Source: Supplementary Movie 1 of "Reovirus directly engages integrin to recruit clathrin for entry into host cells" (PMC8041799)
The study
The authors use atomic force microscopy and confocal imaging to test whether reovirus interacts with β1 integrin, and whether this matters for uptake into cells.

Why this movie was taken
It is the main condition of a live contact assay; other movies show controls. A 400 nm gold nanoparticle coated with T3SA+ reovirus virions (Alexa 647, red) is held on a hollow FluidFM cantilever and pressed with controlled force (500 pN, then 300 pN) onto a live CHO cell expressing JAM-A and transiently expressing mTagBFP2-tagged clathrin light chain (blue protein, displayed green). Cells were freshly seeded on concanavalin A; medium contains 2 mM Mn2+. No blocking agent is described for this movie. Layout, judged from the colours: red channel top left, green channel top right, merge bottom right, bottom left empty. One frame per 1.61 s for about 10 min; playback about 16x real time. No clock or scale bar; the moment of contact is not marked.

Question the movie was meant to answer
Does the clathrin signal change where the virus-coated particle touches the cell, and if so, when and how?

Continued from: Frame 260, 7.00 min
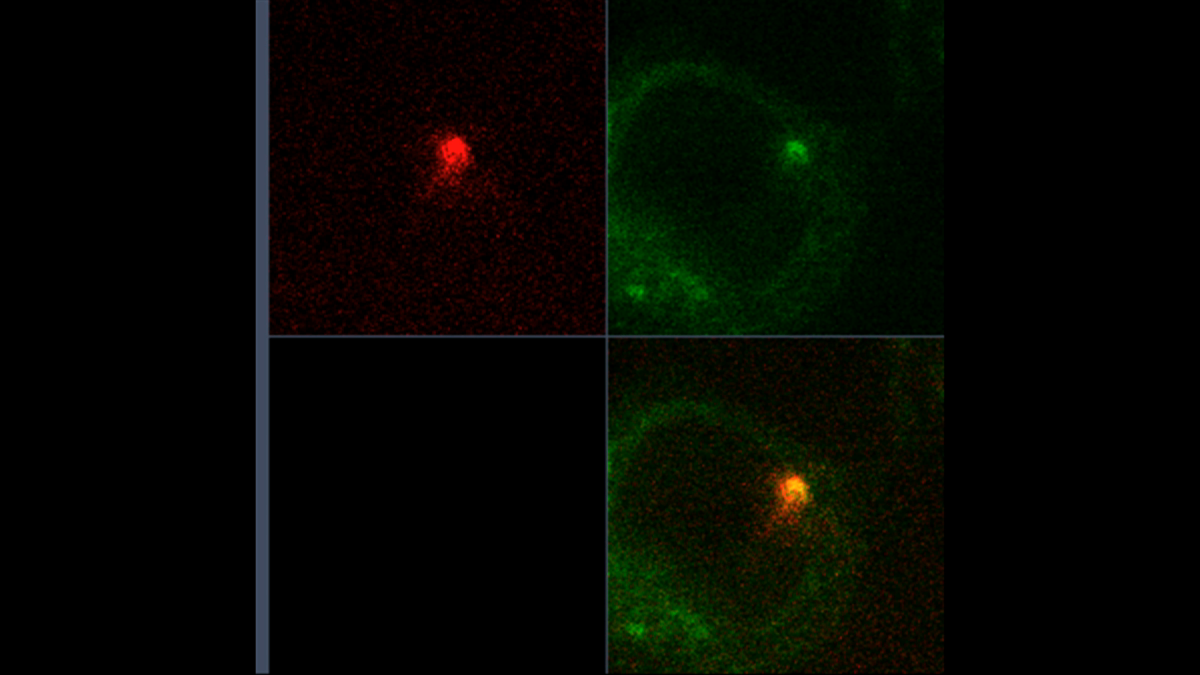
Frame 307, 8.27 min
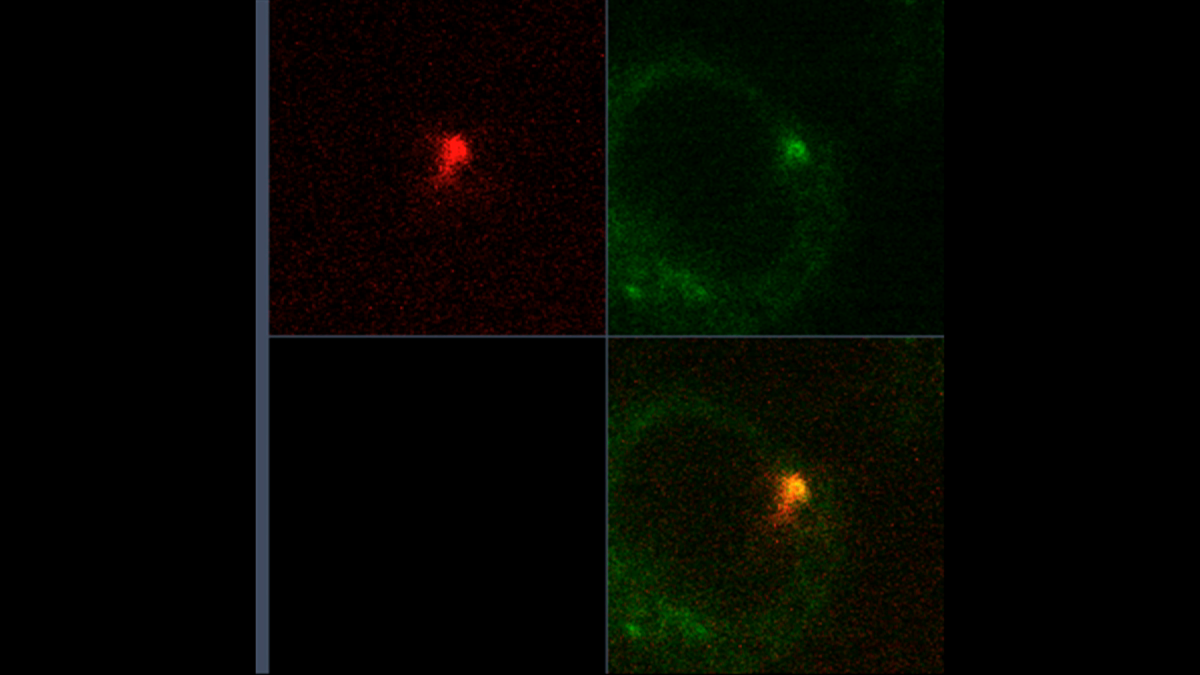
The cell keeps its clathrin assembly on the virus-coated particle, now about 7.7 minutes after its first trace, long after an ordinary coated pit, which in other cells lasts about a minute [PMC2731173], would have shed its coat. The focus edges up by about 5% over its surroundings, within the range of its flicker from frame to frame, while the perinuclear endosomes and Golgi elements dim further. This still favours a near-plateau over a coat in its final stage.

At 8.27 min the focus looks slightly hollow, like a tiny ring. Clathrin wrapped around a 400 nm particle could look this way, but the ring is near the resolution limit, is clear only in this frame and may be noise. Clathrin is bright at the virions' compact core and only faint along their tail. That shape alone cannot exclude some leakage between channels, because the virions' core is too saturated to compare with the tail.

The cell margin beyond the particle draws in gradually, probably through slight rounding or a higher section, yet the focus stays put. The assembly is thus tied to the held particle, with no visible uptake.

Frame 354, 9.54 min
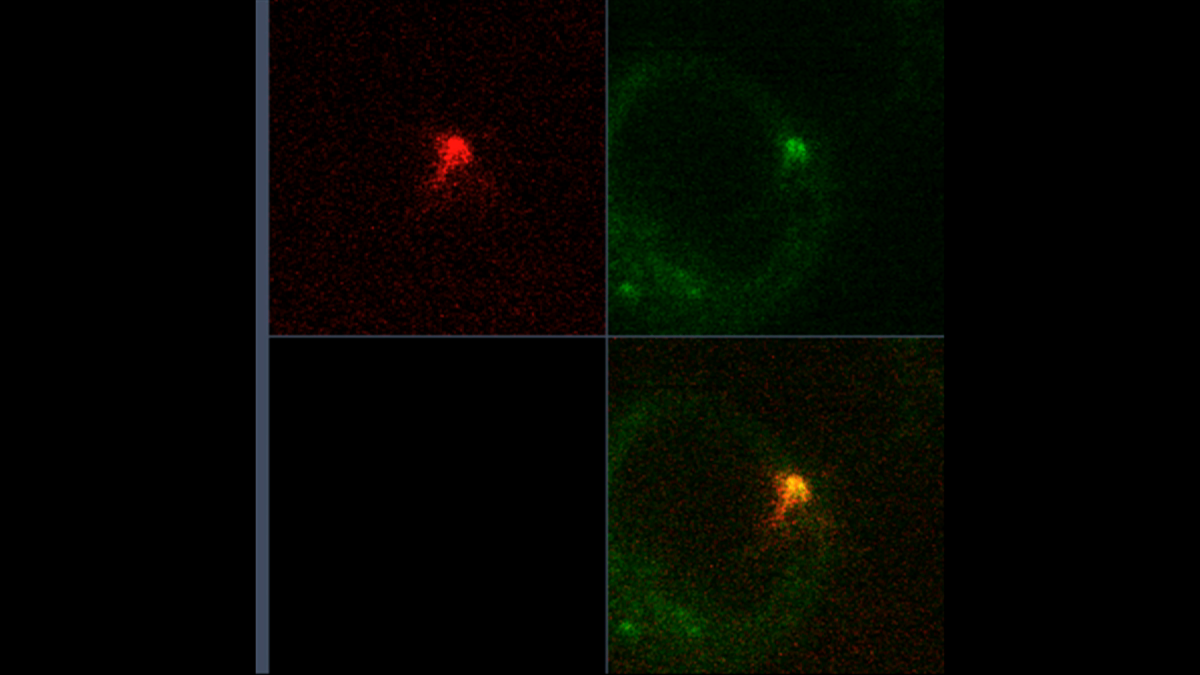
The cell still holds its clathrin assembly at the virus-coated particle, now about 9 minutes after its first trace, with no lasting rise, loss or movement. The focus stays on the virions' compact core while the perinuclear endosomes and Golgi elements fade a little more. This again fits a coat that is maintained on cargo it cannot enclose. The ring suggested at 8.27 min does not persist: the focus is compact, then notched or two-lobed, so that shape was probably noise.

The virions' faint tail widens slightly toward the margin, but no matching clathrin focus appears there; out-of-focus light from the particle or cantilever is likelier than virions spreading over the membrane.

Overall, clathrin appears at the contact near 0.6 min, is distinct by 1.2 min, steps up together with the virions near 2.6 min, grows to about 4.5 min and then persists without visible uptake. Because contact is unmarked, the true delay is unknown, and only the controls can show whether virus binding or β1 integrin is required.

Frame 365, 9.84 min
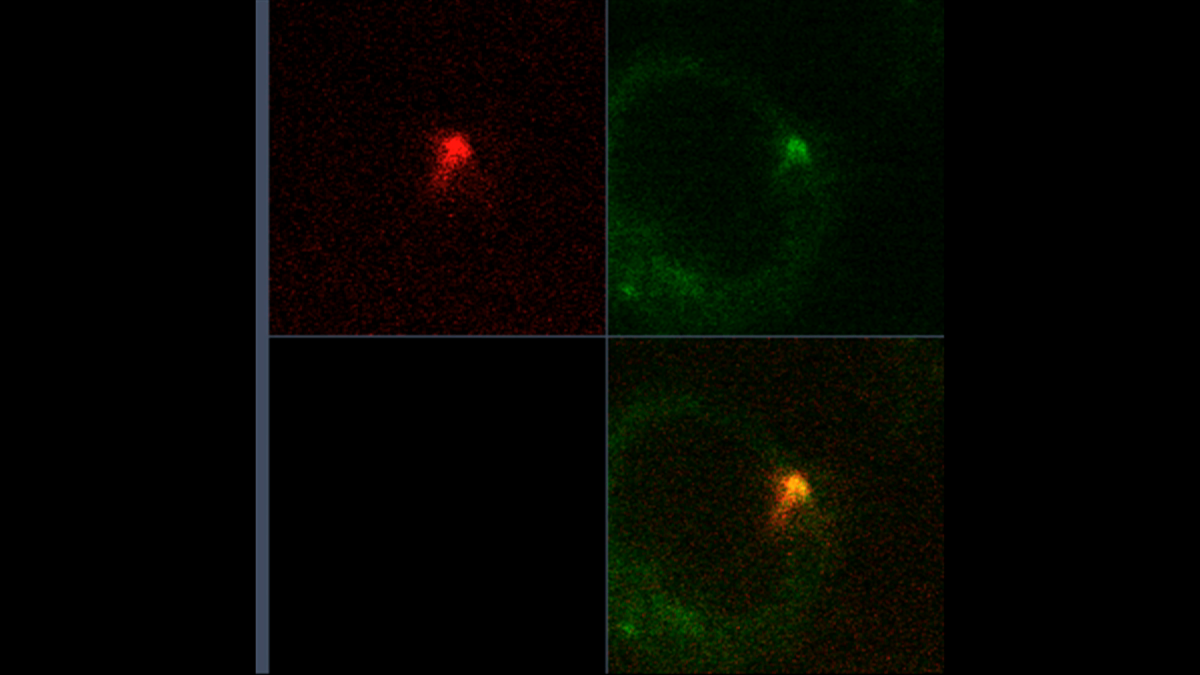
The cell ends this interval still holding its clathrin assembly at the virus-coated particle, about 9.2 minutes after its first trace. Over these 18 seconds the focus stays on the virions' compact core. It looks slightly dimmer and more pointed at 9.84 min, but that is within its usual flicker and does not show the coat coming apart. A perinuclear body, probably an endosome or Golgi element, also weakens a little, so any dimming is not specific to the contact. The virions' widened tail narrows and fluctuates, further evidence against virions spreading over the membrane.

The focus has stayed bright while light chain in the rest of this cell and in its neighbour has lost most of its fluorescence. If that loss is mainly bleaching, the coat must have gained clathrin to hold its brightness; if focal drift contributes, less gain is needed. Either way, the movie shows lasting clathrin at the contact without visible uptake, as expected if the tethered particle cannot be enclosed and released inward.

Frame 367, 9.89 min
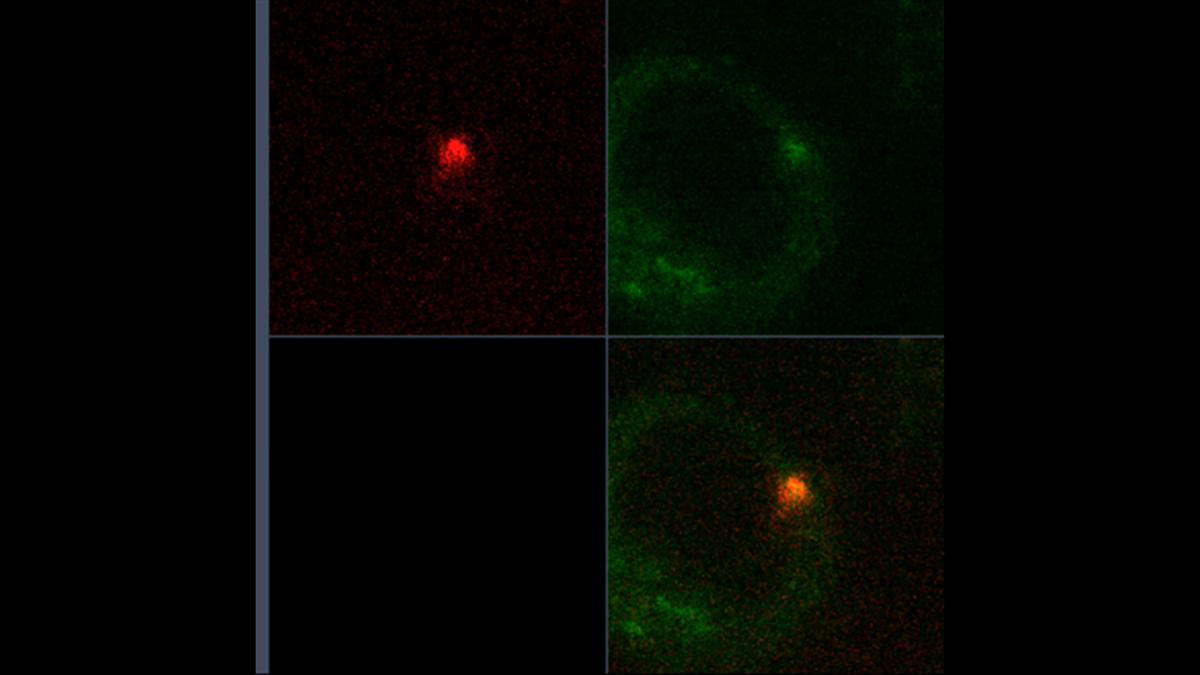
The cell most likely keeps its clathrin assembly at the virus-coated particle, although focus and virions both vanish at 9.86 min and return to the same place by 9.89 min. A coat could hardly be lost and rebuilt in about three seconds. Perinuclear bodies, probably endosomes or Golgi elements, appear sharply only while the contact is missing, so the plane probably jumped to another height. A brief cantilever movement that also displaced the cell is less likely.

The return is incomplete: clathrin above its surroundings is about 40% weaker than before the jump, and the virions' tail is shorter and dimmer. A slightly different height explains both, so this is not evidence of uncoating or uptake.

The jump shows that clathrin and virions lie at a similar height. It also exposes another perinuclear layer, and even there clathrin is far below the saturated level of the first minutes, which supports bleaching as a large part of the general fading. Focus could likewise have sharpened the apparent onset at 0.59 min, because virions and clathrin stepped up together then too; the slower gains while the virions held steady are better evidence for recruitment.

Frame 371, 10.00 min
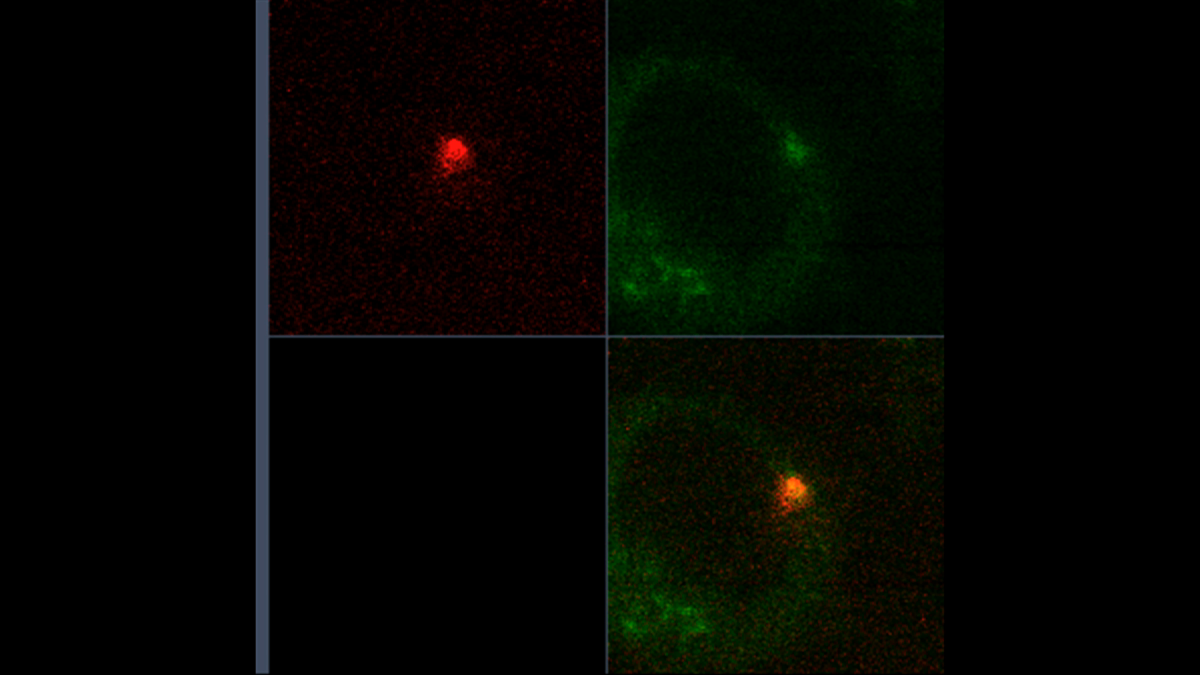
The cell still holds its clathrin assembly at the virus-coated particle, about 9.4 minutes after its first trace, and nothing changes there beyond the usual flicker in these last seconds. After the brief disappearance at 9.86 min, the light-chain focus stays on the virions' compact core in every view, but it remains about 40% weaker above its surroundings than before the jump. It looks slightly better defined at 10.00 min, but the perinuclear bodies, probably endosomes or Golgi elements, also become a little more distinct, so noise or a small focal change explains this better than new coat growth.

The same place and the unchanging, lower level suggest that the contact left the plane for a moment and is now imaged at a slightly different height; with so few frames left, a partial loss of coat cannot be excluded. The virions keep their position and nearly all of their core signal, so there is still no sign of uptake. The most likely state is a lasting coat on cargo too large and tethered to be enclosed; whether light chain exchanges within it remains untested here.

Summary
Reovirus holds a cell through σ1, which binds JAM-A and sialic acid. In earlier work, β1 integrin then promotes uptake, probably by recruiting adaptors that assemble clathrin. Here a virus-coated particle offers many virions at one site. At 0.00 min the CHO cell has clathrin in rim puncta and a saturated perinuclear pool, but no focus at the virions. A faint light-chain patch appears there at 0.59 min and is a distinct focus by 1.19 min. At about 2.59 min virions and clathrin brighten and shift together within one frame, probably because the particle moved. The focus then grows to about 4.5 min and stays near a plateau. At 9.86 min both signals vanish for one frame, probably a focal jump, and the focus returns about 40% weaker. Perinuclear and rim clathrin fade throughout, probably mainly by bleaching, since control cells fade similarly, with some change of section. No uptake is seen. The cell most likely builds and keeps a coat on cargo too large and tethered to enclose, although light-chain exchange within it was not measured.

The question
Largely yes for whether, less for when and how. Clathrin signal rises where the virus-coated particle meets the cell: absent at 0.00 min, faint at 0.59 min, distinct at 1.19 min, stronger from 2.6 to 4.5 min and still present at 10.00 min. The jumps at 0.59 and 2.59 min coincide with jumps in the virions' own signal, so position or focus explains part of them. The best evidence for recruitment is the gain above the surroundings between these jumps (about 70%, much of it as the surroundings fade) and the further gain from 2.6 to 4.5 min (about 45%), while the virions stay nearly constant. Contact is unmarked, so the true delay is unknown. In the companion movies with cRGD, Neu5Ac, ISVPs, an integrin-binding mutant (IBM-1) or a dye-coated particle, no comparable focus forms. This supports a need for virion attachment and integrin binding, but each is one cell with a dimmer particle signal, and this movie cannot separate Mn2+ or pressure effects.

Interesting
The clathrin focus lasts over 9 minutes, against about one minute for ordinary pits and four to five for plaques in other cells [PMC2731173]. It could be a stalled coat, a flat plaque or repeated assembly. Elsewhere, tightly anchored integrin prevents coats from budding and produces long-lived plaques [PMC6148028]; a particle fixed to a cantilever could act in the same way, but this is a guess. Photobleaching recovery, dynamin and actin markers, electron microscopy, or releasing the particle could distinguish these.

Virions and clathrin shift together at about 2.59 min while the rest of the cell shows no such step. A coat attached to the membrane at the particle would move this way, but so would light leaking from the particle. The slow gains at steady virion signal argue against a fixed leak, though the virions' core is saturated. Recorded cantilever position and a single-label particle would settle it.

Clathrin also appears between the contact and the nearest margin: a punctum at 1.19 min, then a streak near 3.4 to 4.0 min. Contact might stimulate nearby pits or fold the cortex, but chance and focal change are as likely. My confidence is low. Volume imaging with a membrane marker, compared with uncoated particles, would test this.

The dark nuclear profile shrinks and rounds, so the focus ends at its border. A higher section is likeliest, but cell rounding or nuclear displacement under load could contribute. Nuclear and membrane labels in volume imaging, with force varied, would separate them.

